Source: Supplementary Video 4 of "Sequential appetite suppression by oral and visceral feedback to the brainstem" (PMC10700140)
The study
The authors record and manipulate two cell types, PRLH (prolactin-releasing hormone) and GCG neurons, in the caudal nucleus of the solitary tract (cNTS) of awake mice, to learn how signals generated during eating are represented there and how these cells affect feeding.

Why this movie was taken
It belongs to setting up single-cell imaging of PRLH neurons. Prlh-Cre mice received a Cre-dependent virus so that PRLH neurons express the calcium sensor GCaMP6s (brighter when calcium rises), and a GRIN lens 0.5 mm in diameter was implanted above the cNTS. A miniature head-mounted microscope (Inscopix) films through the lens. Three configurations were compared in separate videos: freely moving, head-fixed, and head-fixed with body restraint. This one is labelled "Freely moving". Single greyscale panel. Acquisition was at 20 Hz; the playback speed, the processing applied to this clip and any stimulus are not stated. No clock or scale bar is seen in the two frames checked.

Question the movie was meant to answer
What does the imaging field look like over time in this configuration, and can individual neurons be followed in it?

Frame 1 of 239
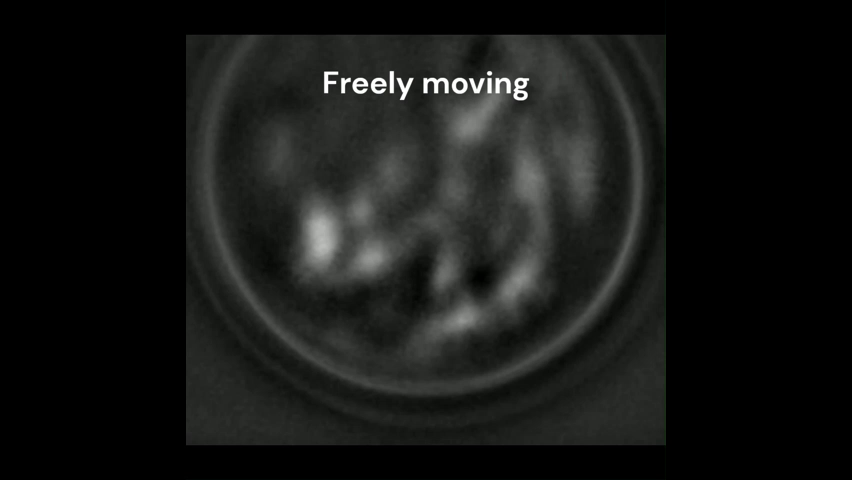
PRLH neurons sit in the caudal nucleus of the solitary tract, the brainstem station where vagal afferents deliver signals from the gut. From other work, these cells are active during feeding bouts and their activation reduces food intake [PMC11773474]. When such a neuron fires, calcium enters through voltage-gated channels and GCaMP6s brightens, then fades over a second or more. The caudal brainstem lies near the flexible junction of skull and neck, so posture, swallowing, breathing and pulse can shift it beneath a skull-fixed lens. The movie tests whether individual neurons stay trackable while the mouse moves freely.

At this moment, GCaMP6s signal comes from perhaps eight to ten soft-edged patches, the brightest a compact one with a smaller neighbour, plus a curved band on the opposite side. If the ring is the rim of the 0.5 mm lens, many patches are 30–40 µm or more across, larger than one cell body, so they probably combine blurred somata, neighbouring cells and neurites. The dark gaps between them may be vessels or unlabelled tissue, but the rim wears similar dark collars, so filtering of the clip probably deepens gaps beside anything bright. One frame cannot separate high calcium from strong expression or better focus, so nothing yet shows which neurons are active. The rim gives a fixed reference: tissue motion should carry all patches together against it, whereas firing should brighten cells individually in place.

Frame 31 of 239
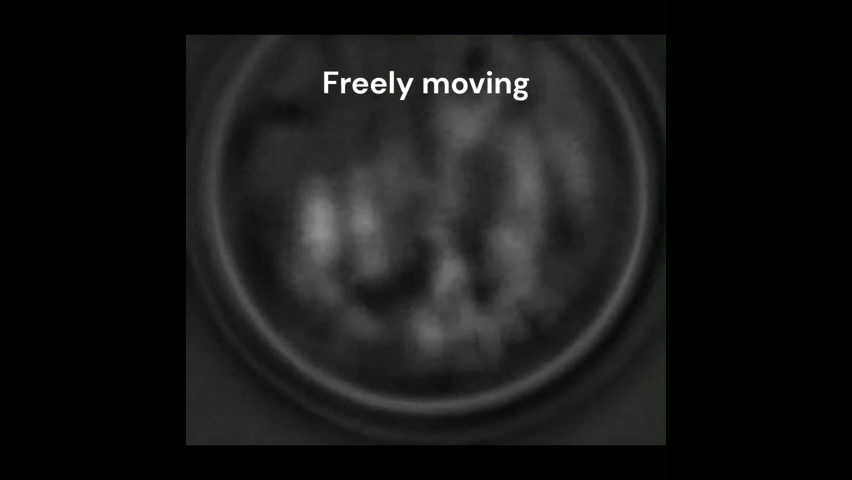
The brainstem is shifting beneath the lens, and that displacement, rather than PRLH firing, explains most of the change. At first the neurons keep their arrangement but wander, by up to about 30 µm along one axis and 20 µm sideways between successive distinct images, if the ring is the 0.5 mm lens. Then the tissue slides away from the near rim by about 50 µm in two steps, bringing a V-shaped band of GCaMP6s-positive tissue into view, probably cells or neurites previously beyond the lens edge or out of focus. The brightest patch briefly resolves into two lobes, so it probably contains two neighbouring cells.

Now nearly all patches dim and stretch along that same axis, with little net travel, while the rim stays sharp. The tissue has probably swung back and forth within one exposure; a depth change could add to the blur. Trunk, head or neck movement, or swallowing, could cause this, but behaviour is not shown. Such a loss of signal could be mistaken for falling calcium. The rim moves in view while the tissue stays nearly centred, so the clip was probably aligned to the tissue; only rim-relative position is informative.

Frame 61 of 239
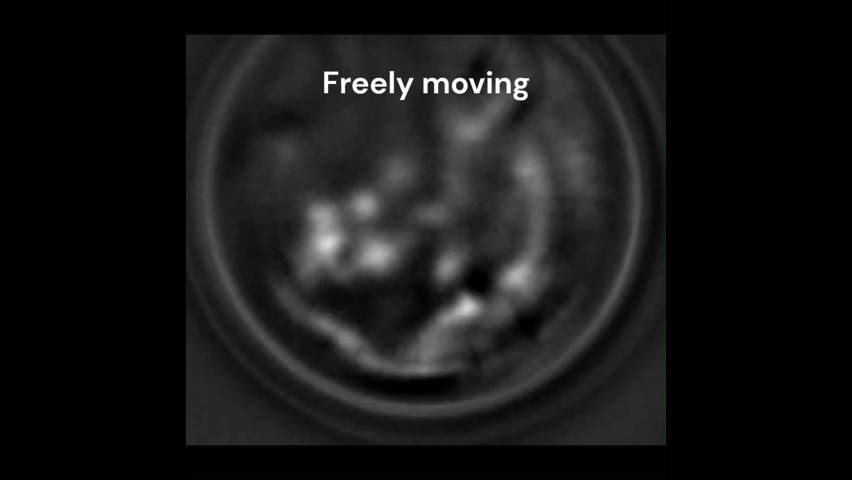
The brainstem swings back beneath the lens and then settles, so the PRLH neurons come back into focus. The tissue first returns blurred and well clear of the near rim, then slides back toward that rim, and nearly all the patches sharpen together. This joint recovery with the same arrangement supports displacement, not falling calcium, as the cause of the earlier dimming. The change is not purely sideways: the beaded V near the rim becomes a thin, continuous curve, as if a different depth were now in focus. That curve may be neurites or a tissue edge along a vessel, rather than a row of somata.

Several smaller shifts follow, each about 10–20 µm if the ring is the 0.5 mm lens, first toward the rim and sideways, then away and back. They change the curve's sharpness more than the central cluster's, before the tissue finally lies nearly still. The brightest patch keeps two lobes, supporting two neighbouring cells, and several compact patches could now be followed as candidate neurons. Their brightness barely changes during this short calm, so no clear individual calcium transient is visible.

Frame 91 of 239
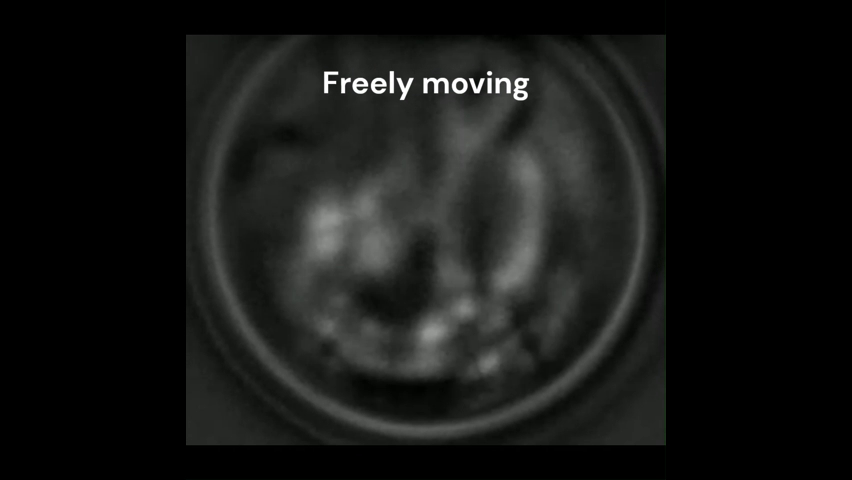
The brainstem holds almost still beneath the lens for most of this interval, drifting by only a few micrometres, then is displaced again abruptly. During the calm, the PRLH patches, including the two-lobed pair, keep their arrangement and the compact ones vary by only about 5%, so no clear individual calcium transient appears; the stretch is too short to call the cells silent. The curve near the rim and the central cluster then soften slightly, before the tissue moves away from the near rim by roughly 30 µm, if the ring is the 0.5 mm lens.

The central cluster dims and blurs while three compact spots emerge near the rim. Uniform defocus would not sharpen some structures as others fade, so the tissue has probably tilted or moved in depth, bringing other PRLH somata or neurites into focus. Firing could contribute, but their appearance with the shift makes displacement more likely. The small round dark gap also fills in, as expected when its bright neighbours blur. The left-hand cluster keeps its order and can still be recognised, but the other structures followed during the calm no longer can with confidence.

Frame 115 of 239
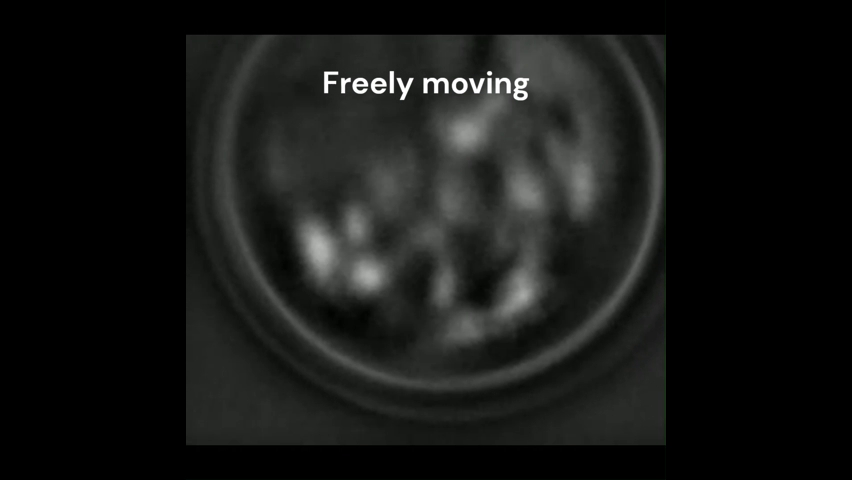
The brainstem swings back and forth beneath the lens, then makes its largest excursion so far, and this motion still dominates the GCaMP6s signal. The tissue first returns toward the near rim, turning the spots there back into a smooth curve, then retreats until the V shows as separate beads. Because beads and curve alternate with tissue position, they probably reflect different depths or tilts rather than firing; some beads could be somata.

The tissue then reverses, smears, and travels roughly 90 µm toward the near rim if the ring is the 0.5 mm lens. Most of the V leaves view or focus, the opposite curved band breaks into discrete patches, and bright patches appear on the far side, probably other PRLH cells or neurites carried in. Firing could add to their brightness but cannot be isolated.

The two-lobed patch and its two neighbours keep their arrangement throughout, so this cluster can be recovered, though many other structures cannot.

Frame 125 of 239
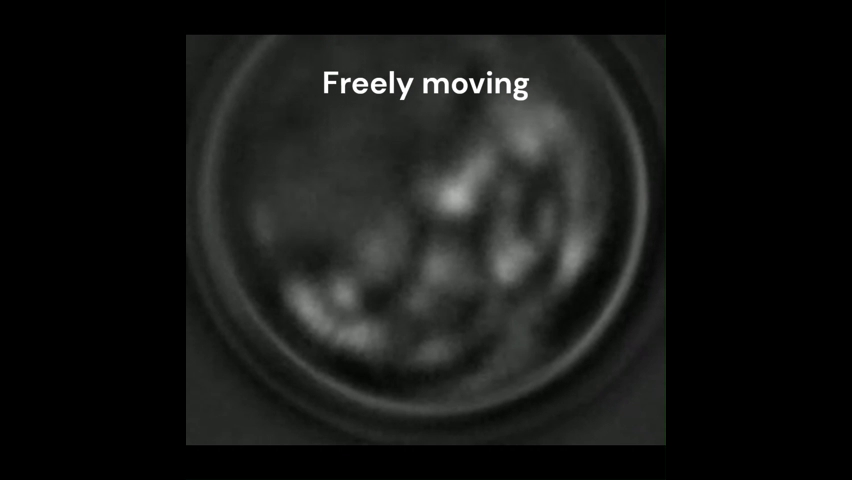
The brainstem continues its last large excursion, sliding farther toward the lower rim in three steps, about 45 µm in all if the ring is the 0.5 mm lens. Displacement again explains the changing GCaMP6s signal better than PRLH firing. With the first step the patches tighten together: the two-lobed patch's neighbours become compact, and what remains of the V thins into arcs near the lower rim. A better-focused plane, or less travel during exposure, would do this.

As the tissue moves on, these arcs nearly vanish, and the left-hand cluster dims and merges into a rim-hugging band, while a central patch with a tapering extension, carried in from the opposite side, stays bright. Such uneven fading fits tilt or depth change, though firing cannot be excluded.

Because separate spots merge into this band, the smooth curve I earlier attributed to neurites or a tissue edge could instead be neighbouring PRLH somata blurred together.

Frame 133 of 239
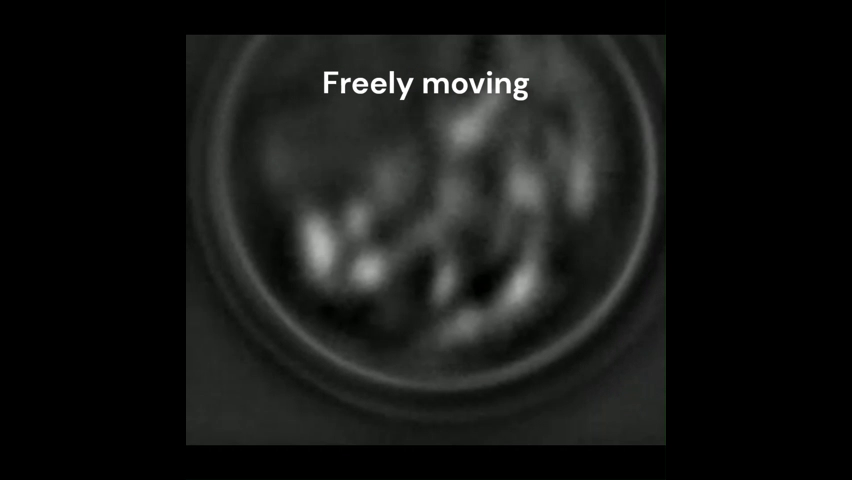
The brainstem makes a small excursion, returns, then jolts, and tissue movement still accounts for the GCaMP6s changes more readily than PRLH firing. First it slips about 10 µm farther toward the rim beside the left-hand cluster, if the ring is the 0.5 mm lens: the merged band thins while the central patch and others tighten. It then moves back about 20 µm, nearly to its starting arrangement, so the brightening was reversible and tied to position.

By the next distinct image the tissue has jumped away from that rim, about 45 µm at the left-hand cluster but only about 30 µm at the central patch. The band opens into two separate bright patches and a haze near the opposite part of the lower rim becomes two more, while the central patch dims. This supports the idea that the smooth bands are neighbouring PRLH cells, or small groups, blurred together. The unequal shifts fit tilt or depth change, and most patches stretch along the travel direction, as exposure smear would produce. A simultaneous calcium rise cannot be excluded, but the cluster's preserved order keeps its identities recoverable.

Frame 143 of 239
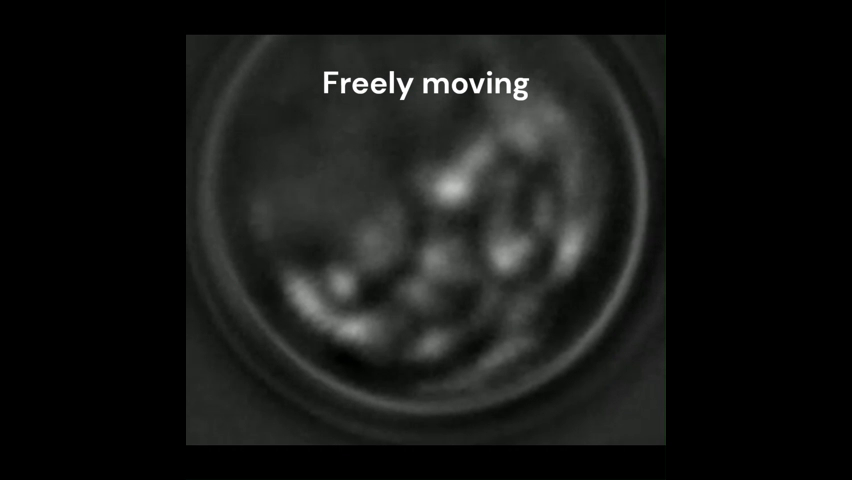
The brainstem returns toward the lower rim in two steps, about 45 µm in all if the ring is the 0.5 mm lens, so displacement again explains the GCaMP6s pattern better than PRLH firing. Before the slide, the left-hand patches and the pair near the lower rim tighten together with almost no travel, as expected if motion smear eases or a better-focused plane arrives.

As the tissue slides, the two bright left-hand patches rejoin into a rim-hugging band, the lower pair fades to a thin arc, and the central patch brightens, keeping its tapering extension. This closely repeats the arrangement seen before the last jolt, so these brightness changes follow tissue position reproducibly, though a coincident calcium rise cannot be excluded.

The extension may be a neurite or a blurred neighbour. The small satellite beside the band stays distinct, making it a useful landmark for recovering neighbouring identities.

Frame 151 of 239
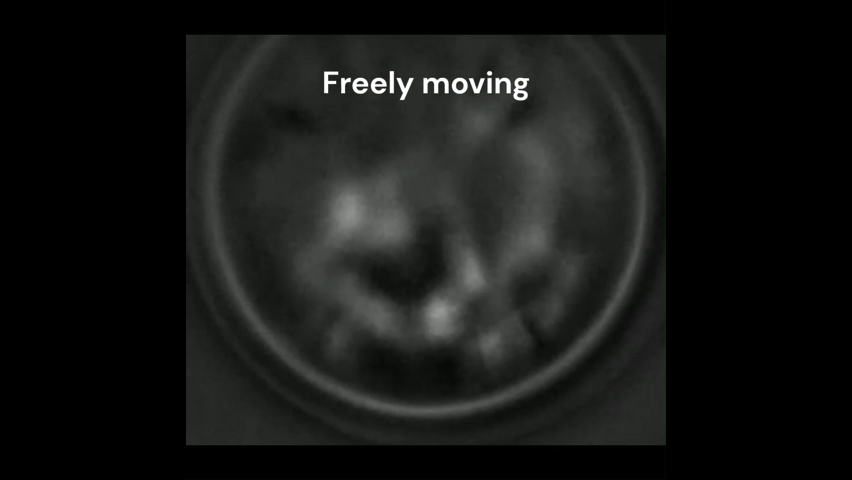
The brainstem slips slightly toward the lower rim and then lurches the other way so abruptly that the whole PRLH view is replaced, again fitting tissue displacement rather than firing. Before the lurch, the central patch, the band and its satellite keep their arrangement over a shift of under 10 µm, if the ring is the 0.5 mm lens.

Nearly all patches then fade and stretch into parallel streaks running toward and away from that rim, as expected if the tissue moves during exposure. By the next distinct image, a bright patch with a dimmer neighbour lies above a broad dark gap, with compact spots below it. The whole excursion covers roughly 100 µm. Coordinated firing would brighten cells in place, not rearrange the whole layout.

The pair above and beads below repeat the plan seen earlier when the V appeared as beads, so the pair is probably the two-lobed patch and its neighbour, though too blurred to separate. The cluster's identities are therefore interrupted rather than clearly lost.

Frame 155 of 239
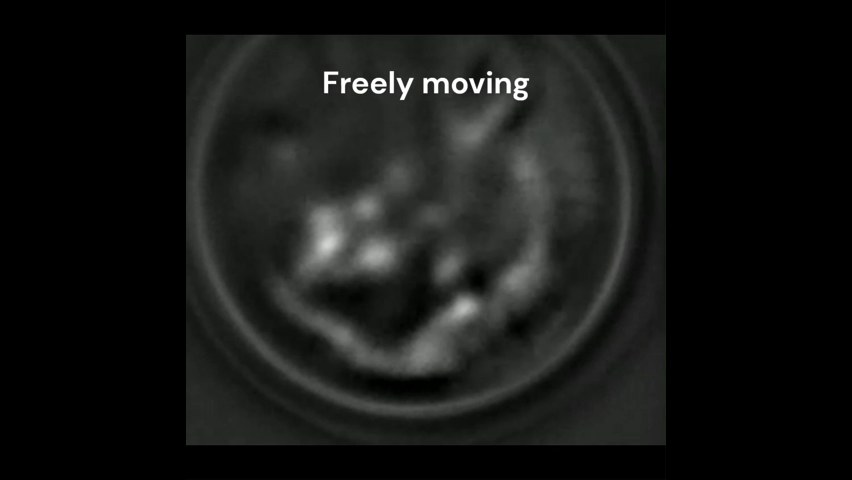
The brainstem comes back into focus beneath the lens in one step, and this recovery, rather than PRLH firing, explains the brightening. Between one distinct image and the next, the tissue moves toward the lower rim by roughly 35 µm, if the ring is the 0.5 mm lens. The blurred pair resolves into an elongated two-lobed patch, a compact neighbour and a small satellite, while the beads below the dark gap become part of a continuous V-shaped curve.

Bright structures sharpen and the gaps between them darken. Out-of-focus haze clearing would do this, but the gaps alone cannot exclude calcium, because the clip's filtering can deepen gaps beside any brightening cell. The joint shift and the sudden change of shape are the stronger evidence. A coincident rise in some cells cannot be excluded.

The main shapes keep their relative order, which confirms the bright pair as the two-lobed group. Its cells look trackable again, but the gap in tracking means activity during the excursion is lost.

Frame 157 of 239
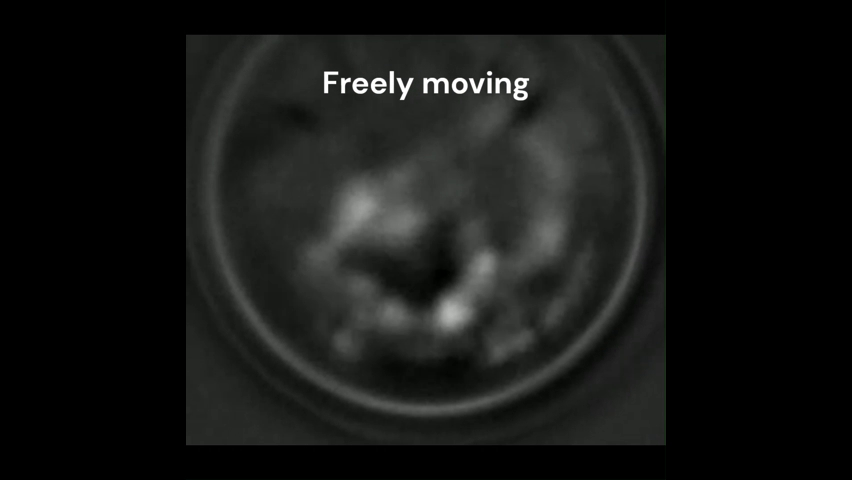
The brainstem lurches back out of register within two frames, away from the lower rim by roughly 40–50 µm if the ring is the 0.5 mm lens, so displacement again explains the PRLH signal better than firing. The two-lobed patch and its neighbour dim and merge into haze and their small satellite is lost, while the continuous V breaks into beads and fainter patches appear beyond it near the rim. Sharpening on one side with blurring on the other fits tissue tilting or moving in depth, and the dark gap travels with the cells.

A diffuse swelling near the V's base becomes the brightest compact spot, probably a PRLH soma or small group coming into focus; a simultaneous calcium rise remains possible.

This closely resembles the arrangement just before the last recovery, suggesting the tissue swings between repeatable positions. My last note's view that the cluster looked trackable again held only briefly: its order survives, but its brightness cannot now be read as activity.

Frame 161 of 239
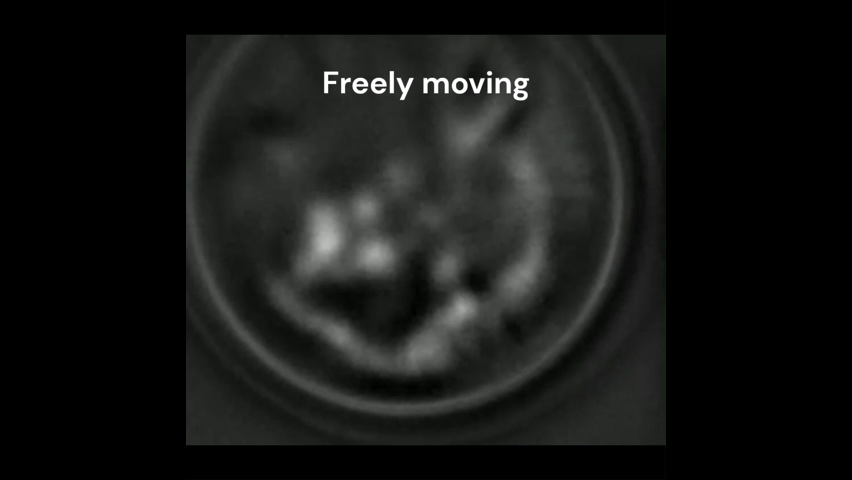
The brainstem swings back toward the lower rim in a single step, by roughly 40 µm if the ring is the 0.5 mm lens, so tissue position again explains the PRLH signal better than firing. The hazy left-hand cluster resolves into the elongated patch, its compact neighbour and the small satellite, while the beads rejoin a continuous V and the fainter patches beyond it disappear. The dark gaps move with the cells, and a small round one reappears beside the V's right arm, perhaps the vessel noted earlier or only the dark surround of bright neighbours.

The compact spot at the V's base, which I had allowed might include a calcium rise, spreads into a dimmer swelling in the same step. GCaMP6s normally fades over hundreds of milliseconds or longer, so loss this abrupt, alongside sharpening elsewhere, favours a focus change, although the clip's frame interval is uncertain.

This second return to the same arrangement strengthens the idea of repeatable tissue positions. Neighbouring identities can be recovered, but activity is not continuously readable.

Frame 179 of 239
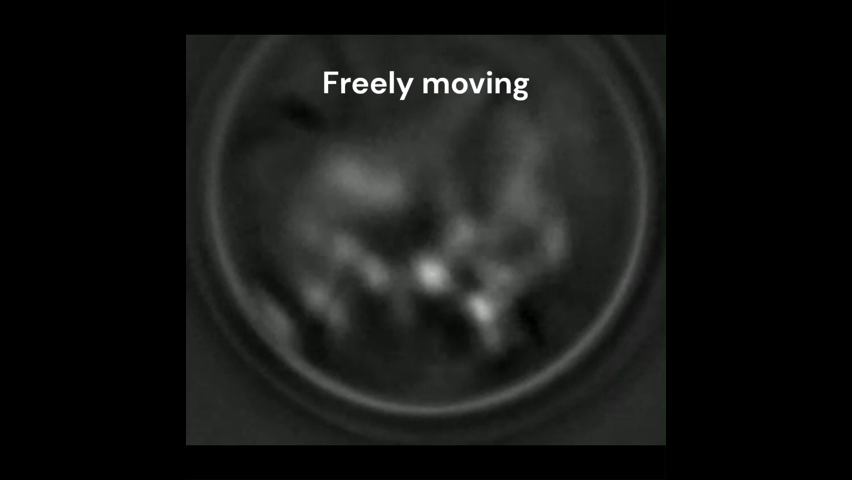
The brainstem drifts gently at first, then lurches away from the lower rim, and displacement again accounts for the PRLH signal better than firing. During the calm, the tissue slides sideways toward the left rim by roughly 25 µm if the ring is the 0.5 mm lens. The left-hand cluster keeps its order, while the V's left arm fades, its right arm tightens into a compact spot, and a faint band and patch appear nearby. Such gradual, uneven changes fit a small tilt, though a slow calcium rise in that spot is possible.

The patches then smear together into near-vertical streaks, and a different view emerges: the cluster probably becomes the upper haze, and two bright compact spots appear below it, with fainter patches toward the rim. The brighter spot may be the V's base, sharpened as in the previous excursion, which would mean a larger jump, perhaps 80–100 µm. That recurrence supports focus over firing, but the match is insecure, so individual activity is again unreadable.

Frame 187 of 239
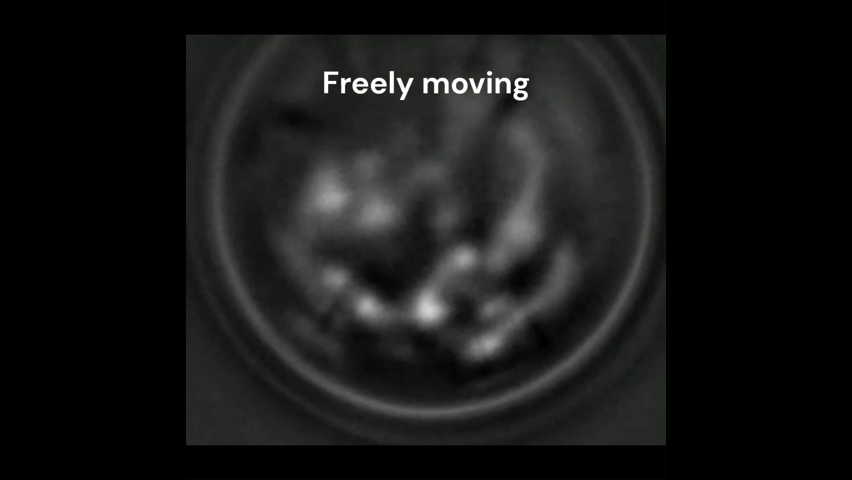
The brainstem moves back toward the lower rim in stages, about 40 µm in all if the ring is the 0.5 mm lens, and the PRLH landmarks return with it. An initial shift tightens the beads, a second stretches the bright spots along the direction of travel, and a third brings them back into sharp focus.

The upper haze splits into two patches with a small satellite. Below, a band links the brightest spot to its right-hand neighbour, rebuilding the V with the small round dark gap beside it. This supports the match I called insecure: the haze was the left-hand cluster and the spot the V's base, so the previous jump was probably the larger one.

That spot stays bright throughout, dimming only during the smear, so it offers no clear calcium transient, though sustained high calcium is possible. Meanwhile its lower neighbour draws out into an oblique band and the patch at the lower left rim fades, fitting tilt or depth change rather than a purely sideways slide.

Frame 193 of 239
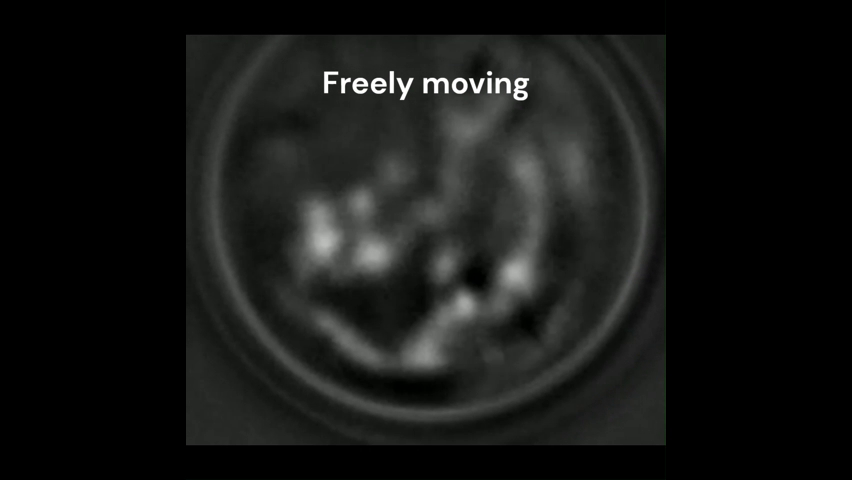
The brainstem retreats briefly, then sweeps toward the lower rim, so tissue displacement again explains the PRLH signal better than firing. In the retreat, slightly under 10 µm if the ring is the 0.5 mm lens, nearly all patches blur and dim together. By the next distinct image the tissue has reversed, for a net shift of roughly 50 µm.

The left-hand cluster sharpens into the two-lobed patch, its neighbour and satellite, and a spot on the right also tightens. Meanwhile, the V's base spreads into a dimmer swelling, its left beads merge into a smooth line, and the oblique band nearly disappears. This third recurrence of the swap suggests the two groups lie at different depths or tilt, so no one position keeps every cell in focus.

The round dark gap beside the base has filled in, while another appears above the right arm. These are probably different structures, or dark surrounds of different bright neighbours, so I gave that gap too much weight as a landmark.

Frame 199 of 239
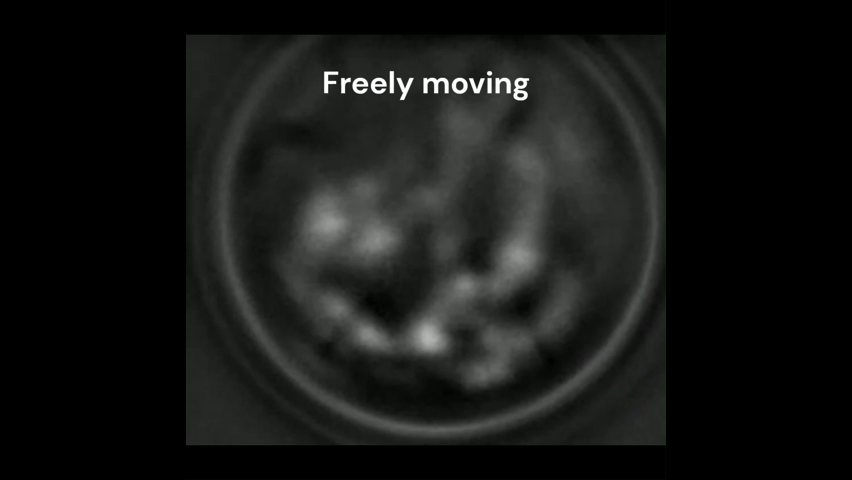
The brainstem lurches back away from the lower rim, by roughly 40 µm if the ring is the 0.5 mm lens, and this again explains the PRLH signal better than firing. Nearly all patches first stretch along the direction of travel, and the V's right arm splits into overlapping strands, probably because movement during exposure, or frame blending, superimposes two positions.

As the new view settles, the two-lobed patch and its neighbour soften and their satellite almost disappears. Meanwhile, the V's base tightens into the brightest spot, beads reappear along its left arm, and the oblique band returns below. This repeats the earlier swap in reverse, so these groups probably come into focus at different tissue positions; added calcium at the base remains possible.

The round gap beside the base reopens while the one above the right arm remains faintly visible, supporting my correction that they are separate structures.

